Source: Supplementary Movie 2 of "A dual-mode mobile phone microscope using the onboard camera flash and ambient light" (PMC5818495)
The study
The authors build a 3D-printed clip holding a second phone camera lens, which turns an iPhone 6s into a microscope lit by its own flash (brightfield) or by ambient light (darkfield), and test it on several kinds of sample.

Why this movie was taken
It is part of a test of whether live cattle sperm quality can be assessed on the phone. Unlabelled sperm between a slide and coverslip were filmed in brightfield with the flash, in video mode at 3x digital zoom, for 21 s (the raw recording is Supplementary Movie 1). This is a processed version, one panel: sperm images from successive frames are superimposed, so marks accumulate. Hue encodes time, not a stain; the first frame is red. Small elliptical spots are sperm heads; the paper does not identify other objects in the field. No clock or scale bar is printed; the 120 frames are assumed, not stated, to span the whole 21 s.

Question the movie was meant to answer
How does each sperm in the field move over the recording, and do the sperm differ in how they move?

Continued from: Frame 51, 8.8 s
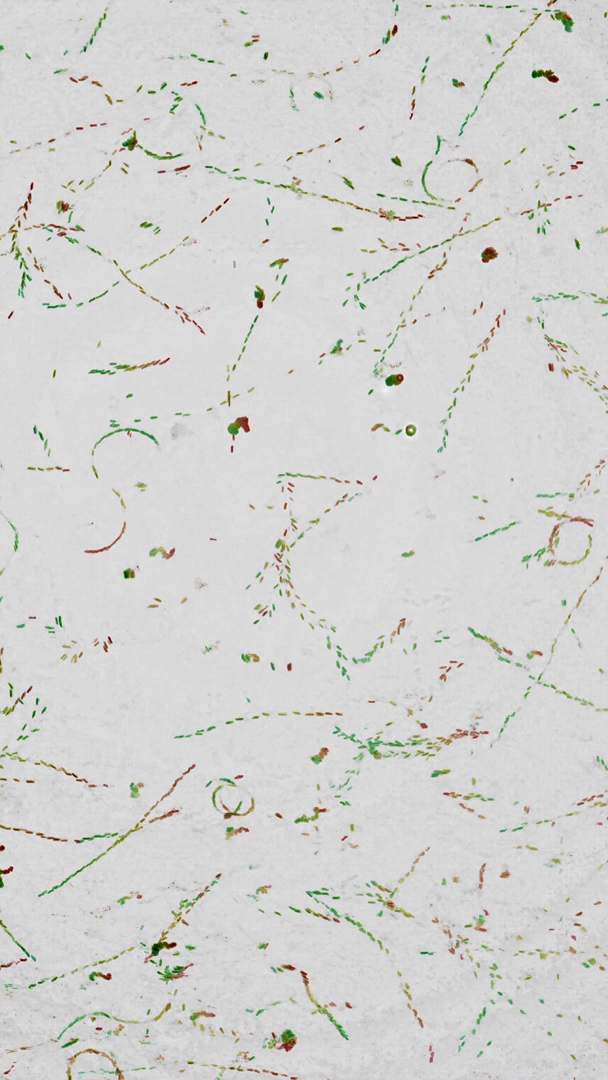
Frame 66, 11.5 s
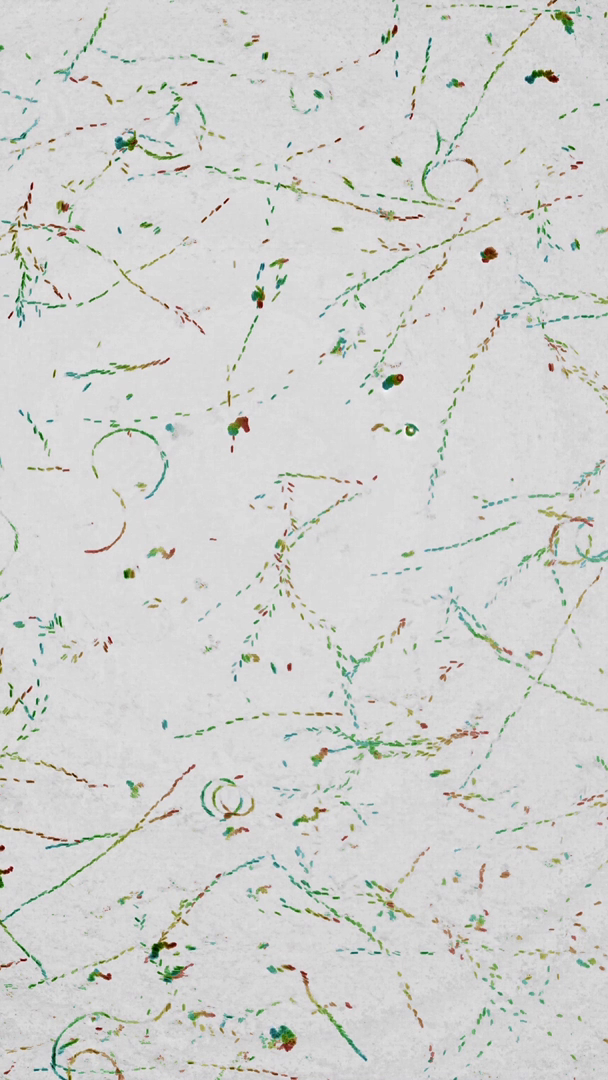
Circling sperm keep swimming without getting far, because their flagella hold a biased beat. The ring swimmer has closed a second counterclockwise loop and started up the right side of a third, taking about four seconds per lap. Its second loop overlaps the first, with its centre shifted left by between one and two head lengths. Small variations in beat or in contact with the glass could move it, perhaps helped by the slow leftward flow.

Near the right margin, a sperm that came in from the edge lays a clockwise loop across the older counterclockwise one. It is either another cell or the earlier one back after leaving the field and reversing. At upper right, the sperm that left its clockwise loop now bends counterclockwise over a new top, so its turn has probably reversed.

The arc-maker has carried its clockwise turn down the far side and back inward. The lower-left swimmer that had bent clockwise now curls steadily counterclockwise. Reversal can therefore go in either direction, as rolling onto the other face would allow.

The diagonal runner left of the ring has reached the field's left edge, so its apparent pause was probably missed detection. The short-stepped cell gains only about two head lengths, roughly half or less of what the steep runner adds.

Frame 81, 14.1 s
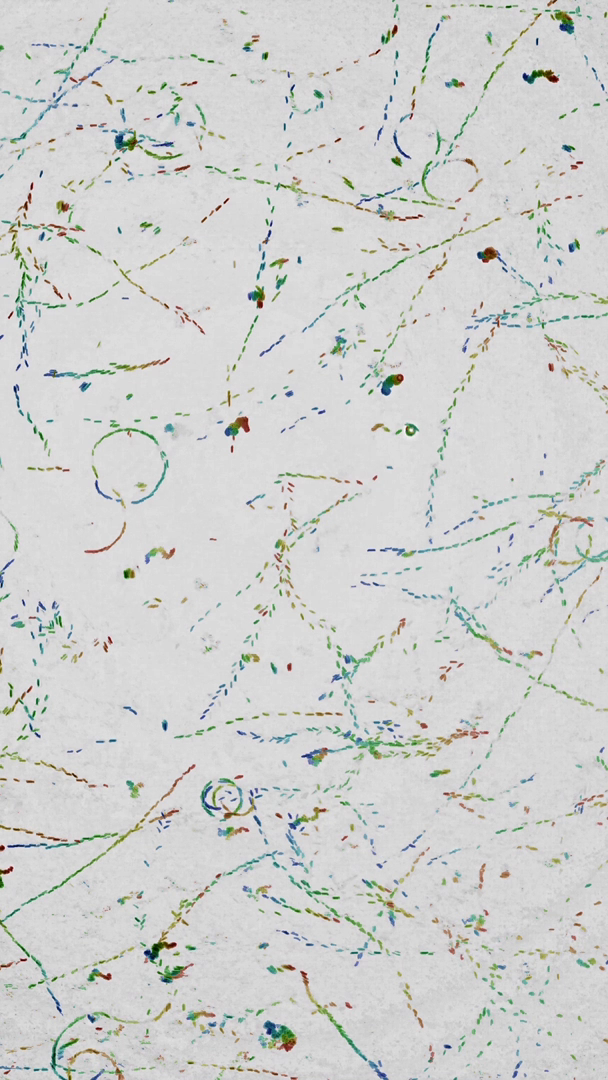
The arc-maker's flagellum has held its reversed bias long enough to complete a clockwise circle, its newest marks crossing the bottom of the loop and rising on the far side. The circle is about twice as wide as the ring swimmer's, so its turning bias is probably smaller relative to its thrust. The ring swimmer is most of the way round its third counterclockwise lap, close to its second on the left but with a higher bottom; marks inside the ring may belong to another sperm. At upper right, the cell that left its clockwise loop is now sweeping counterclockwise down the far side of a new one, about one loop-width away. Its opposite turn has lasted for seconds, like the arc-maker's, as expected if a cell rolls once and then holds its new face.

Straight motors persist: the long diagonal runner adds about seven head lengths, the short-stepped cell only about two.

Many compact bodies again carry their newest marks on their left side. Their slow leftward creep, about a tenth of a head length per second, cannot explain the fast, differently directed paths. It cannot explain the ring's upward shift either.

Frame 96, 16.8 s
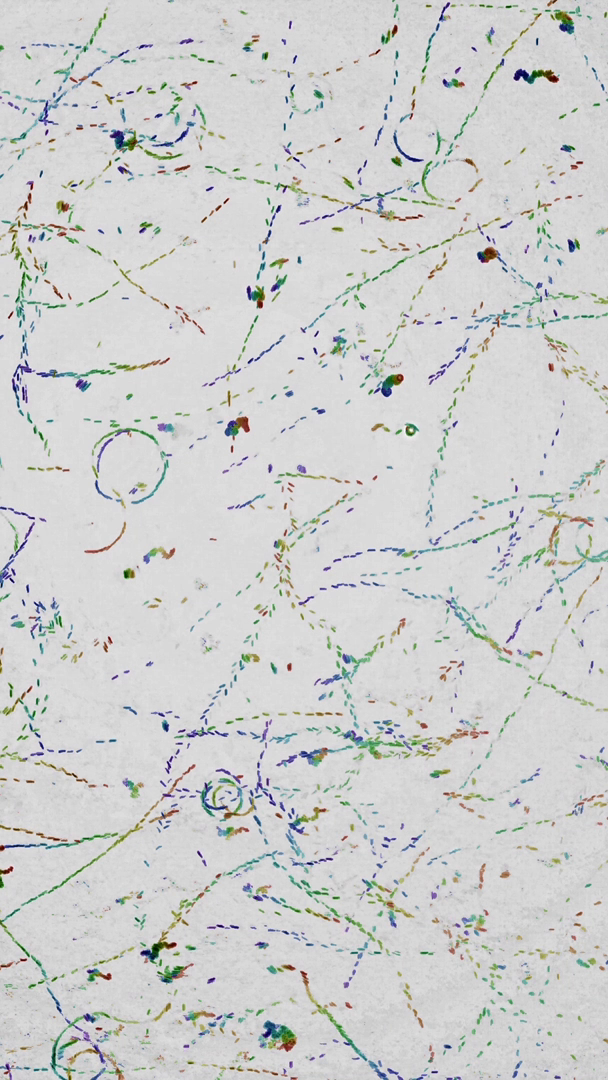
Flagella are sustaining both turning and straight swimming, even as slow leftward movement carries the weakly motile bodies. The arc-maker has begun a second clockwise lap, rising up the left of its loop and over the top, slightly inside its first track, so its reversed beat bias has outlasted a full turn. That inward shift runs against the creep, making steering variation or changing glass contact likelier than flow alone. At upper right, the newer circler continues counterclockwise across the bottom of its loop.

The long diagonal runner adds about six head lengths. Two leftward swimmers at right of centre also persist, the upper one bending gently downward. A sperm beside the ring swimmer climbs steadily across a crowded leftward path; nearby, descending marks continue beyond another crossing, though cell identity there is uncertain. These paths show no obvious stopping.

The worm-shaped compact body at upper right again extends left, supporting slow creep, but far too little to explain the swimmers' speed.

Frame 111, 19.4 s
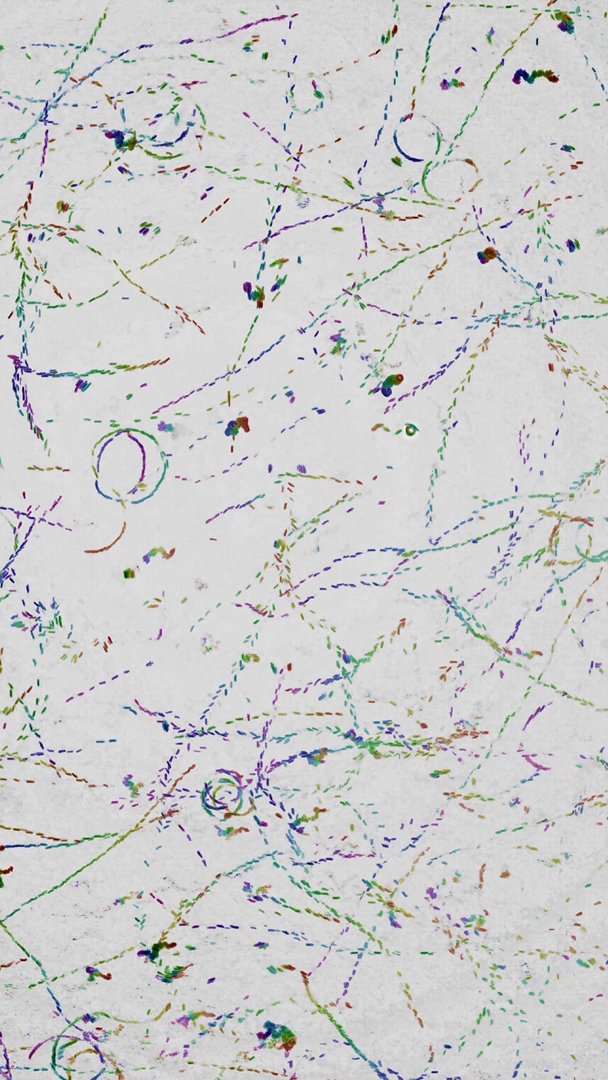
The arc-maker's flagellum has kept its reversed bias but now bends the cell more sharply. Its newest marks pass over the top and down the inside of the first clockwise loop on the right, while this lap's left side stayed close to the old track, so the second circle is narrower. Slow leftward creep would shift both sides together, so it cannot explain the narrowing alone; greater beat asymmetry, or a change in glass contact, is likelier.

Straight motors differ in output too. A sperm at upper left drives rightward and slightly upward for roughly nine head lengths, while the long diagonal runner adds about five or six.

In the right lower field a new hooked path appears, its upper limb first, so a sperm is probably curling counterclockwise. The lower-left circler lays a fresh arc outside its earlier loops. The ring swimmer lays another lap, down the lower left, up the right side and over the top, with its bottom higher than before. Its circle has therefore moved upward while its hand and size stay nearly the same, so its beat bias holds. Compact clusters still only gain marks at their edges, mostly on the left, as slow creep predicts.

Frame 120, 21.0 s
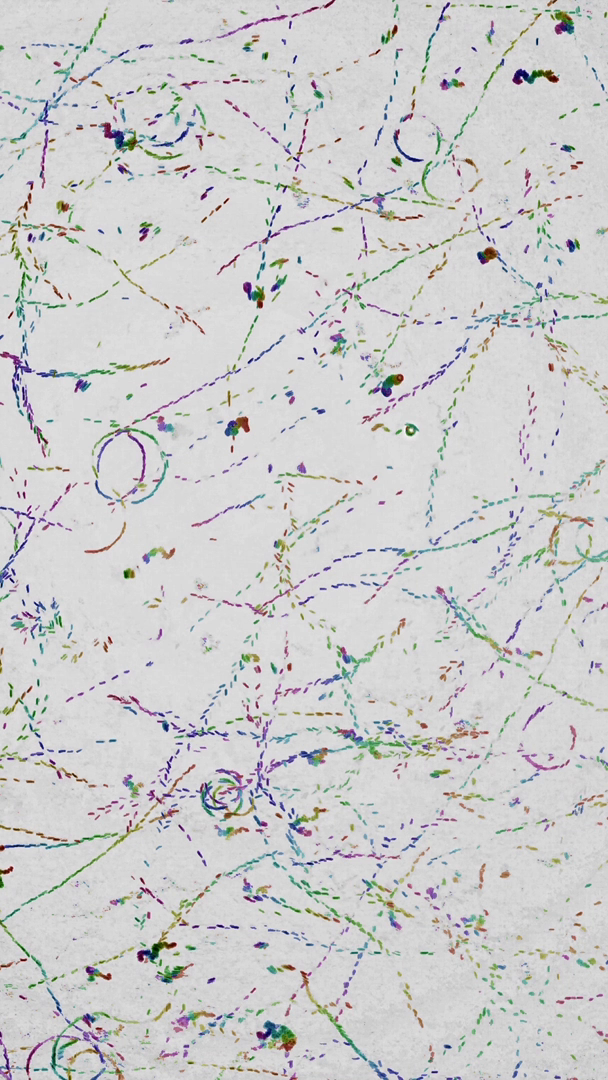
Flagellar bias has turned the new right-hand hook into a nearly closed counterclockwise circle, about six head lengths across, as its sperm swept along the bottom and up the right side. In that time it laid down at least as much path as the upper-left straight runner, which gained about four or five head lengths and reached the top edge. Circling here again reflects steering rather than a weak motor.

The ring swimmer adds a short mark on its upper left, continuing its turn, while a different sperm cuts straight across the inside of its loop. The lower-left circler continues down its outer arc. The arc-maker has carried on to the bottom of its narrower loop, but in broken marks that can't test whether its sharper turn continues.

Compact clusters barely spread, and their leftward creep has almost stopped. By the end, this field holds persistent straight swimmers, circlers of both hands, about three cells that probably reversed their turn, and bodies with little net motion. These paths show net propulsion, but without resolved tails they can't separate dead cells from tethered, beating ones.

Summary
Each bull sperm swims by dynein-driven bending of its flagellum. Thrust sets how far it goes; left-right imbalance in the beat, and whether the cell rolls to average it out, sets how it turns. At 0.0 s no paths existed. By 0.5 s some cells were advancing, and by 2.1–2.3 s straight runners, turning cells and compact marks were distinct. Runners held their headings for seconds at roughly three head lengths per second, while circlers travelled comparable paths with little net gain. Runners mostly left broken, beaded trails and circlers smoother arcs, as expected if runners roll and circlers mostly hold one face toward the glass. The ring swimmer lapped counterclockwise about every four seconds to the end, while its centre drifted. The arc-maker turned counterclockwise, switched by about 6.4 s, had completed a clockwise circle by 14.1 s, and was on a narrower second lap at 19.4 s. The upper-right swimmer made the opposite switch between about 8.6 and 11.5 s, and a lower-left one by 8.6 s. Compact bodies crept slowly, mostly leftward, from early on, and almost stopped near the end. The largest ring-like body stayed put, so weak flow fits better than stage movement. The tails were never resolved, so beat asymmetry and rolling are inferred.

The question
Partly answered. The sperm clearly differ: some run straight, some curve or circle, some advance slowly, and others show little net movement. The frames at 2.3 and 6.4 s separate these patterns best, before paths crowd; 11.5 and 21.0 s show that straight running and circling persist. The movie doesn't give every sperm's motion, because flashing heads, missed detections, focus changes, cells entering and leaving, and crossing paths break identities. Gaps between marks are not a measure of speed. The missing scale prevents absolute speeds, and matching against the raw recording suggests that the processed frames stop about a second before its end, so the label times run about 5% long. Compact marks cannot separate dead, stuck and tethered beating cells, and the unidentified bodies must not be counted as immotile sperm.

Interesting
1. About three sperm probably reversed their turn, in both directions. The arc-maker's circles before and just after were almost equally tight. In bull sperm, infrequent rolling flips the direction of circling with little change in curvature [PMC8387022], so a roll is the likeliest cause; a calcium-driven change in beat is not excluded. I'm fairly confident of the reversals, less so of the mechanism. High-speed imaging of head orientation with a calcium dye could separate these.

2. Circlers of both hands shared the field, and single cells changed hand. A fixed chirality at one glass surface does not explain this; in mouse sperm, turn direction follows which face is presented [PMC4354980]. Tracking which face each bull sperm presents would test whether that rule holds here.

3. In the raw recording, most straight runners' heads were dark in only about a fifth of frames, in brief flashes, against roughly half or more for circlers. That pattern fits rolling, though video compression and focus also affect visibility, and one straight runner was dark about half the time. The short-stepped cell also flashed but advanced only about a third as fast as the runners, so its beat may be weaker, slower or more sideways. Uncompressed high-speed video could compare rolling rate, beat frequency and advance per beat.

